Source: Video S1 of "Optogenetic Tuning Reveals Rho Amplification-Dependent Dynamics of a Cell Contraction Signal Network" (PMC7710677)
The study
The authors use light-controlled perturbations, TIRF microscopy and mathematical modelling in human U2OS osteosarcoma cells to study how the GTPase Rho, its activator GEF-H1 and myosin influence one another.

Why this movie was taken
To perturb Rho locally and abruptly. One U2OS cell is shown in three side-by-side channels. Left: the perturbation construct, constitutively active RhoA (mTurquoise2-eDHFR-RhoA Q63L). Centre: a Rho activity sensor (mCitrine-Rhotekin-GBD), which binds active Rho. Right: mCherry-GEF-H1 C53R, a mutant that does not bind microtubules. The cell also carries a membrane anchor (TagBFP-HaloTag-CAAX, not shown) linked to a photocaged dimerizer. A single focused 405 nm pulse at time 0 uncages it, intended to tether the RhoA construct to the plasma membrane at that spot; the spot is not marked. TIRF detects signal near the cell's lower surface. Colours appear to be an intensity scale (blue low, red to orange high), not stated in the paper. Clock from -01:40 to 06:40 min:sec, 12 frames per min (5 s apart). Scale bar 10 µm.

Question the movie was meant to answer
After the light pulse, do the signals in each of the three channels change, and if so where, when and for how long?

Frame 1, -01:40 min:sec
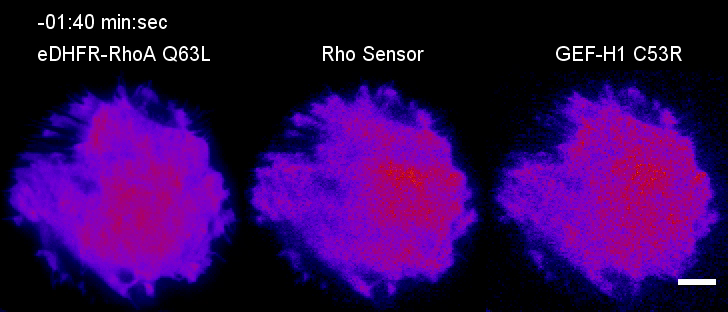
The cell's contraction switch is at baseline, 100 s before the light pulse. Rho cycles between an inactive GDP-bound and an active GTP-bound form, and GEF-H1 loads it with GTP. At the membrane, active Rho drives actin assembly and, through ROCK, myosin II contraction. Other work shows that active Rho can bind the PH domain of GEF-H1 and its relatives (PMC5988292), which could recruit more activator and amplify the signal, while myosin may feed back to restrain it. Microtubules normally hold GEF-H1 inactive; the C53R mutant escapes that control, so its location should report mainly other interactions.

The Q63L construct cannot efficiently hydrolyse GTP, so tethering it at one spot supplies an abrupt, local dose of active Rho. The test is whether that dose draws in GEF-H1 and raises the Rho sensor there and beyond.

For now all three proteins spread through the adherent cell without a sharp focus, as expected if the RhoA construct is still mostly untethered and cytosolic; it is only somewhat richer in the cell body and along one concave stretch of margin between protrusions. The sensor and GEF-H1 are both modestly enriched in a broad zone of the cell body. That overlap may reflect basal Rho activity, but thicker cytoplasm or closer membrane contact could also produce it in TIRF, and straight stripes across the sensor signal suggest that uneven illumination sharpens its zone.

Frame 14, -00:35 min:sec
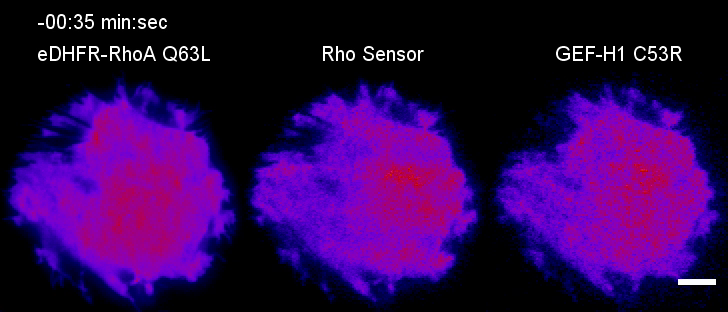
The contraction network stays near its resting state, so whatever loads and unloads Rho is roughly in balance over these 65 s. The broad zone of the cell body enriched in the sensor and GEF-H1 holds its place, and the RhoA construct forms no focus, consistent with the dimerizer still being caged. A zone this stable looks more like a lasting feature, such as closer membrane contact or sustained basal activity, than a passing burst of Rho signalling.

GEF-H1 dims by about 8% across the whole cell, probably through bleaching, while the sensor barely falls. A small GEF-H1-rich patch at the cell edge fades by no more than this general loss, so it is no sign of GEF-H1 leaving that site, and no Rho pulse appears even though spontaneous pulses are known in U2OS cells.

The cell margin is already remodelling: the concave stretch between protrusions draws inward by about 1 µm, with the RhoA-rich rim moving with it. Ordinary adhesion turnover or resting contractility could drive this, so later edge movement cannot automatically be credited to the pulse.

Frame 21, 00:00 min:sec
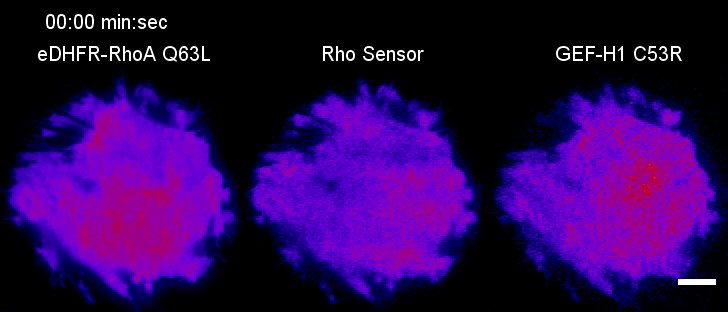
The contraction network holds steady until 5 s before the pulse, with the sensor's central enrichment intact, although a notch about 3 to 4 µm deep opens in one lobe of the margin before any light is given. At time 0 the sensor falls abruptly by about a third around one site inside the cell edge and less with distance, leaving the far lobe untouched. The RhoA construct drops in the same region, with a compact spot losing about 40% inside a broad zone losing about 15%.

Real loss of Rho activity seems unlikely, because the construct itself dims too, and within 5 s. More probably the 405 nm light bleached mTurquoise2 and mCitrine, with diffusion and stray light spreading the loss beyond the focus. The compact spot probably marks where the pulse landed, and sensor levels here cannot yet be read as Rho activity.

GEF-H1 is largely spared. It dims slightly between the spot and the nearest edge, but brightens a little around the spot relative to its surroundings, well beyond its earlier fluctuations. That could be the first recruitment by tethered RhoA, or a light effect on mCherry; one frame cannot decide. Tethering itself is not yet visible.

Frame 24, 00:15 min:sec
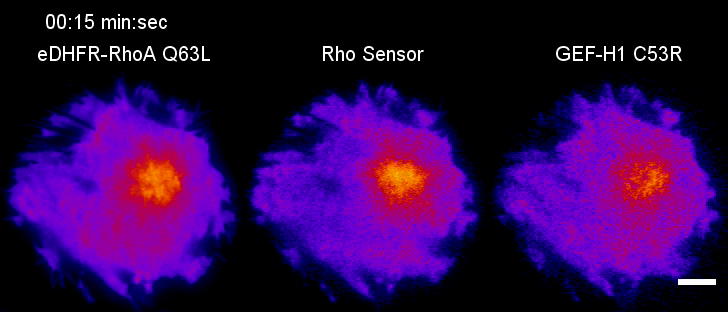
Tethering is now under way: the dimerizer captures the RhoA construct at the membrane, where it builds a focus roughly 10 µm across. It appears within 5 s as scattered patches, then fills in and brightens through 15 s, as expected if cytosolic RhoA keeps diffusing in and being trapped.

The Rho sensor rises there on the same timescale, so active Rho is available to effectors. This alone does not show activation of the cell's own Rho, because the sensor can bind tethered Q63L directly. Its dimmer halo beyond the core could reflect spread of active Rho, or diffusion of bound complexes.

GEF-H1 also gathers at the spot, more weakly and mostly within 10 s. Since C53R does not bind microtubules, it is probably recruited by active Rho, the step that could close a positive feedback loop. Its slight brightening at time 0 lies at this site, favouring early recruitment. The cell outline shows no clear contraction yet.

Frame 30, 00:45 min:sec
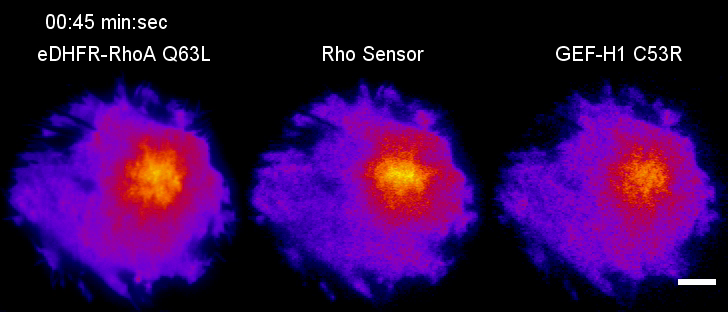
The RhoA construct is approaching a steady state at the membrane: its focus brightens and fills in until about 30 to 35 s, then changes little. Probably most of the uncaged dimerizer is now occupied, or the nearby cytosolic pool is running low. The focus stays in place with only slightly wider margins, so the anchor's lateral diffusion has not dispersed the dose.

The Rho sensor also intensifies at the core and then levels off, while its weaker halo extends toward the nearest cell edge. GEF-H1 keeps accumulating a little longer, filling its patchy focus and gaining a broader halo by 40 to 45 s. This sustained recruitment strengthens the case that active Rho holds GEF-H1 at the membrane. Both halos could mean that GEF-H1 is activating the cell's own Rho, but the RhoA construct has a halo too, so spread of tethered Q63L could explain them. No self-propagating wave leaves the site, and the cell outline barely moves.

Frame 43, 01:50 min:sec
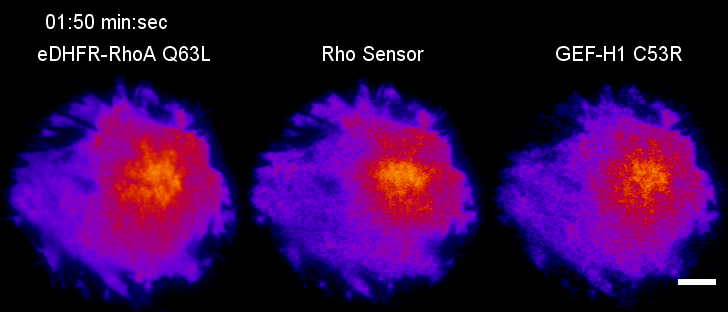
The tethered RhoA dose now passes its peak and slowly spreads. The RhoA construct holds its brightest focus until about 55 s, then the core dims steadily while its halo strengthens toward the nearest cell edge and into the cell body. Loss at the centre with gain around it fits lateral diffusion of the membrane anchor; bleaching may add to the dimming but cannot explain the growing halo. The core keeps its place and patchy texture, so some complexes may be slow-moving, or the patches may mark uneven membrane contact.

The Rho sensor follows, its core fading as its halo reaches the edge, so active Rho tracks the spreading dose. GEF-H1 holds its focus better, losing little at the core while its halo widens. Its continued presence suggests that the remaining active Rho is enough to retain it. If GEF-H1 amplifies Rho here, the gain is too weak to keep the sensor at its peak or launch a wave. The cell outline still shows no clear contraction.

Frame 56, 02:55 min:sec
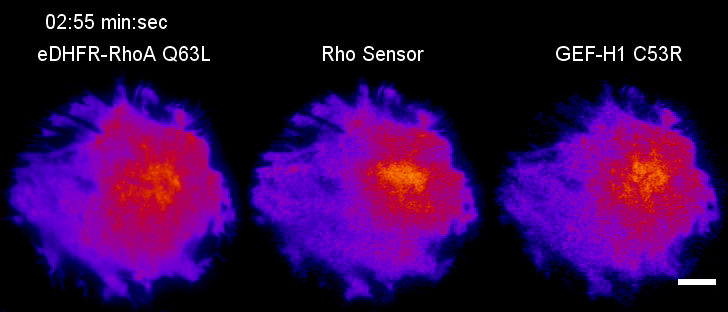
The Rho response is declining with its trigger. The RhoA construct keeps thinning at the core, its bright patches breaking up as it spreads out to about 13 µm from the centre at half height. The Rho sensor falls in step: at the core both are now just under half of their peak rise above the pre-pulse level. That is what a passive readout of tethered Q63L should do, so the sensor gives no sign here that the cell's own Rho is adding much, although its focus spreads a little less than the RhoA does.

GEF-H1 behaves differently, keeping about three quarters of its peak rise while its halo hardly changes. Slow unbinding, near-saturated binding to the remaining active Rho, or extra support from endogenous Rho loaded by GEF-H1 could each hold it there. Bleaching is not the main cause of the RhoA decline, because its total signal across the cell stays level.

The edge nearest the site holds still, and the concave margin farther along keeps creeping inward as it did before the pulse. Strong contraction, and any myosin-driven shutdown, is not evident.

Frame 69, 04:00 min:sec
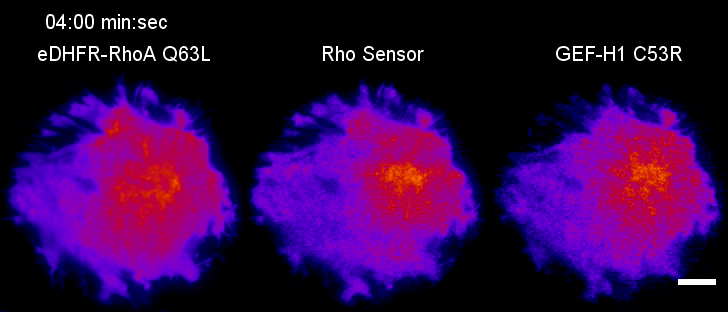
The Rho response keeps running down with its trigger, so it does not behave like a switch that stays on once flipped. The RhoA construct keeps evening out across the membrane, leaving a thin, broken core. The Rho sensor fades beside it to a smaller, patchier core, both now near a third of their peak rise, while GEF-H1 thins at its centre but still keeps about 60% of its rise and a broad halo. The sensor thus follows the dose with little delay, and GEF-H1 is the component that lags, probably through slow release or because the remaining active Rho still suffices to hold it. Bleaching may contribute, but is too small to explain the decline of RhoA.

The RhoA construct also brightens into a small patch at the concave margin, clear from about 03:15. This is the RhoA-rich rim present before the pulse, carried inward as that margin retracts. The sensor and GEF-H1 rise there more weakly. Spreading RhoA reaching a membrane fold or a closer contact at a retracting edge is more likely than a new Rho pulse. The edge nearest the stimulated site does not move, so contraction driven by the dose remains undemonstrated.

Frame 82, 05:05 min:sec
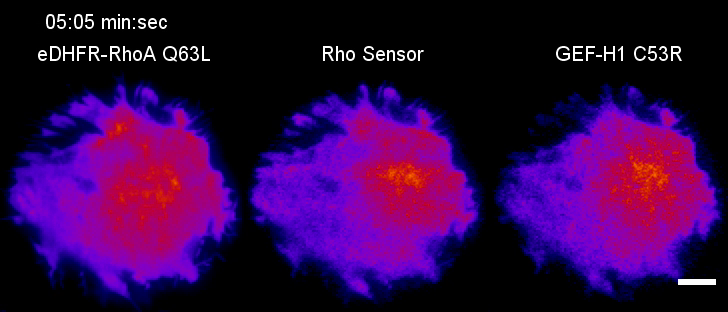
The Rho response keeps decaying, but now slowly, as the tethered dose comes close to evening out across this side of the cell. The RhoA construct's core thins into a few scattered patches, barely brighter against its surroundings than before the pulse. The Rho sensor still shows a compact core at the original site, but about two thirds of that contrast was there before the pulse, so it is mostly baseline enrichment rather than a sustained response. GEF-H1 flickers from frame to frame with a modest net loss, yet stays raised over the core and a broad area around it.

The patch of RhoA construct at the retracting margin strengthens and now rivals the core. The sensor has risen there too, and GEF-H1 slightly, while both have faded in the membrane just inside. A shared rise suggests that folded, thicker or more closely attached membrane contributes, with extra active Rho on top of it possible. GEF-H1 forms no sharp focus there, so the patch is not a second site of recruitment like the first.

The nearest edge remains in place, so strong contraction is still not evident.

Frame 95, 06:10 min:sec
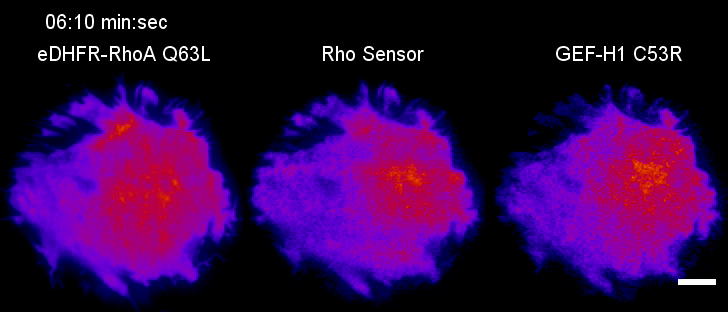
The Rho response is settling into a slow tail, with little change over these 65 s. The RhoA construct's core loses a few more of its scattered bright patches, and the Rho sensor's core becomes slightly smaller and dimmer at the original site. Because Q63L resists GTP hydrolysis and its tether should be long-lived, the local signal probably ends mainly because the dose spreads through the membrane, rather than because the RhoA switches off; bleaching may add a little to the decline.

GEF-H1 stays raised at about half of its peak rise, fluctuating with only a slight net loss, and much of that excess is now broad rather than focal. Its persistence fits continued retention by active Rho that has spread across this side of the cell. The remaining compact focus lies in the zone enriched before the pulse and is only a little sharper than it was then, so a stimulus-driven focus is hard to separate from baseline.

The RhoA patch at the retracted margin persists, with a weaker sensor signal and no sharp GEF-H1 focus. The edge nearest the site stays in place, giving no sign of strong contraction, and no second Rho pulse appears.

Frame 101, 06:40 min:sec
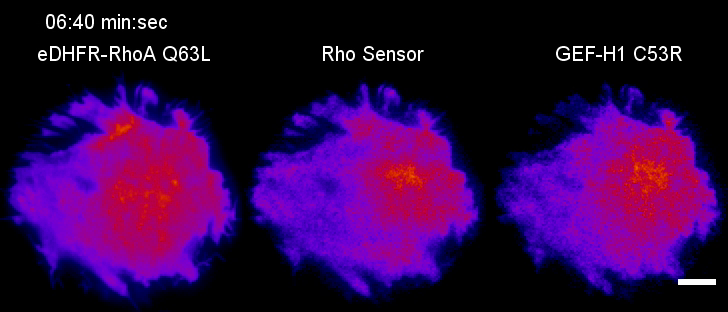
The Rho network barely changes over these last 30 s, so it ends in a slow tail rather than a second pulse or a clean shutdown. The RhoA construct keeps its few scattered core patches and its separate patch at the retracted margin. The Rho sensor's core and the GEF-H1 focus change by no more than their frame-to-frame flicker.

Across the movie, tethered RhoA drew both the sensor and GEF-H1 to the same site within seconds. The sensor levelled off by about 45 s and then faded over minutes in step with the RhoA core, while GEF-H1 declined least. This supports recruitment of GEF-H1 by active Rho, the link needed for positive feedback. Whether GEF-H1 then activates the cell's own Rho remains unproven, because the sensor also binds Q63L and followed it closely; removing GEF-H1 or blocking its exchange activity would test that. The edge nearest the site never moved, and the margin that did retract had begun before the pulse, so myosin's contractile output and inhibitory role are not tested here.

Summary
Active Rho drives actomyosin contraction, and GEF-H1 activates Rho. If active Rho also recruits GEF-H1, the two can amplify each other. Before the pulse, all three proteins were spread through the cell, with the sensor and GEF-H1 mildly enriched in the region later targeted. At 00:00 the sensor and RhoA construct dimmed around that site, probably bleached by the 405 nm light. Within 5 s the dimerizer began trapping RhoA Q63L at the membrane, and the sensor and GEF-H1 gathered there too. RhoA and the sensor peaked at about 35 s, and GEF-H1 at about 50 to 55 s. From about 55 s the RhoA focus thinned as its halo widened from about 7 to 15 µm (half-width) by 04:00, consistent with diffusion along the membrane. Whether the anchor or RhoA itself sets that mobility is open: tethered GEF-H1 in the study's next movie stays compact for over 2 min. The sensor faded in step with RhoA, and only GEF-H1 clearly lagged. The response therefore resembles a dose-dependent readout with slow GEF-H1 release or retention, rather than a self-sustaining switch. No wave, second pulse or strong contraction appeared.

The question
Yes, all three signals rise locally at one site inside the cell edge. All are visible there by 00:05, GEF-H1 more weakly; the 00:15 frame shows them together. RhoA and the sensor peak near 00:35 and both fall to half of their peak rise by about 02:40, and the RhoA focus is nearly dispersed by 05:05. GEF-H1 reaches half only at about 06:20 and is still raised at 06:40, so its full duration is not captured. Most of the compact contrast left in the sensor and GEF-H1 at 06:40 was already present before the pulse, although GEF-H1 remains higher over a broad area. The movie answers where and when clearly, but how long only partly, because that prior enrichment blurs the return to baseline. It supports GEF-H1 recruitment by active Rho, but not activation of endogenous Rho, because the sensor also binds Q63L and followed it closely.

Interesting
1. The RhoA patch at the margin (clear from about 03:15, strong at 05:05 and 06:40) is a rim already RhoA-rich before the pulse, carried inward by a concave margin that retracts about 3 µm over the movie. The sensor rises there too and GEF-H1 slightly, without a sharp focus. Membrane folding or closer contact at a retracting edge is the simplest cause. Moderate confidence; co-image a plain membrane marker and pulse that site directly.

2. GEF-H1 dims by about 10% in the lobe far from the pulse while it gathers near the site, then stays low (compare 00:00 with 02:35), although its whole-cell signal is level. RhoA also dips there during tethering but later recovers. Recruitment may deplete a limited cytosolic pool, which would restrain amplification, though bleaching could contribute. Low to moderate confidence; compare unpulsed cells and vary GEF-H1 expression.

3. The edge nearest the site does not move despite minutes of tethered active RhoA, and the retracting parts of the margin began moving before the pulse. Adhesions may resist the tension, or the dose may be too weak or local. In the study's next movie, the sensor falls within about a minute in a cell where GEF-H1 is tethered, and myosin gathers from about 45 s in another such cell, so negative feedback might be acting here unseen. The lack of pulse-triggered retraction is fairly certain, its cause is not; combine the pulse with traction force and myosin II imaging.

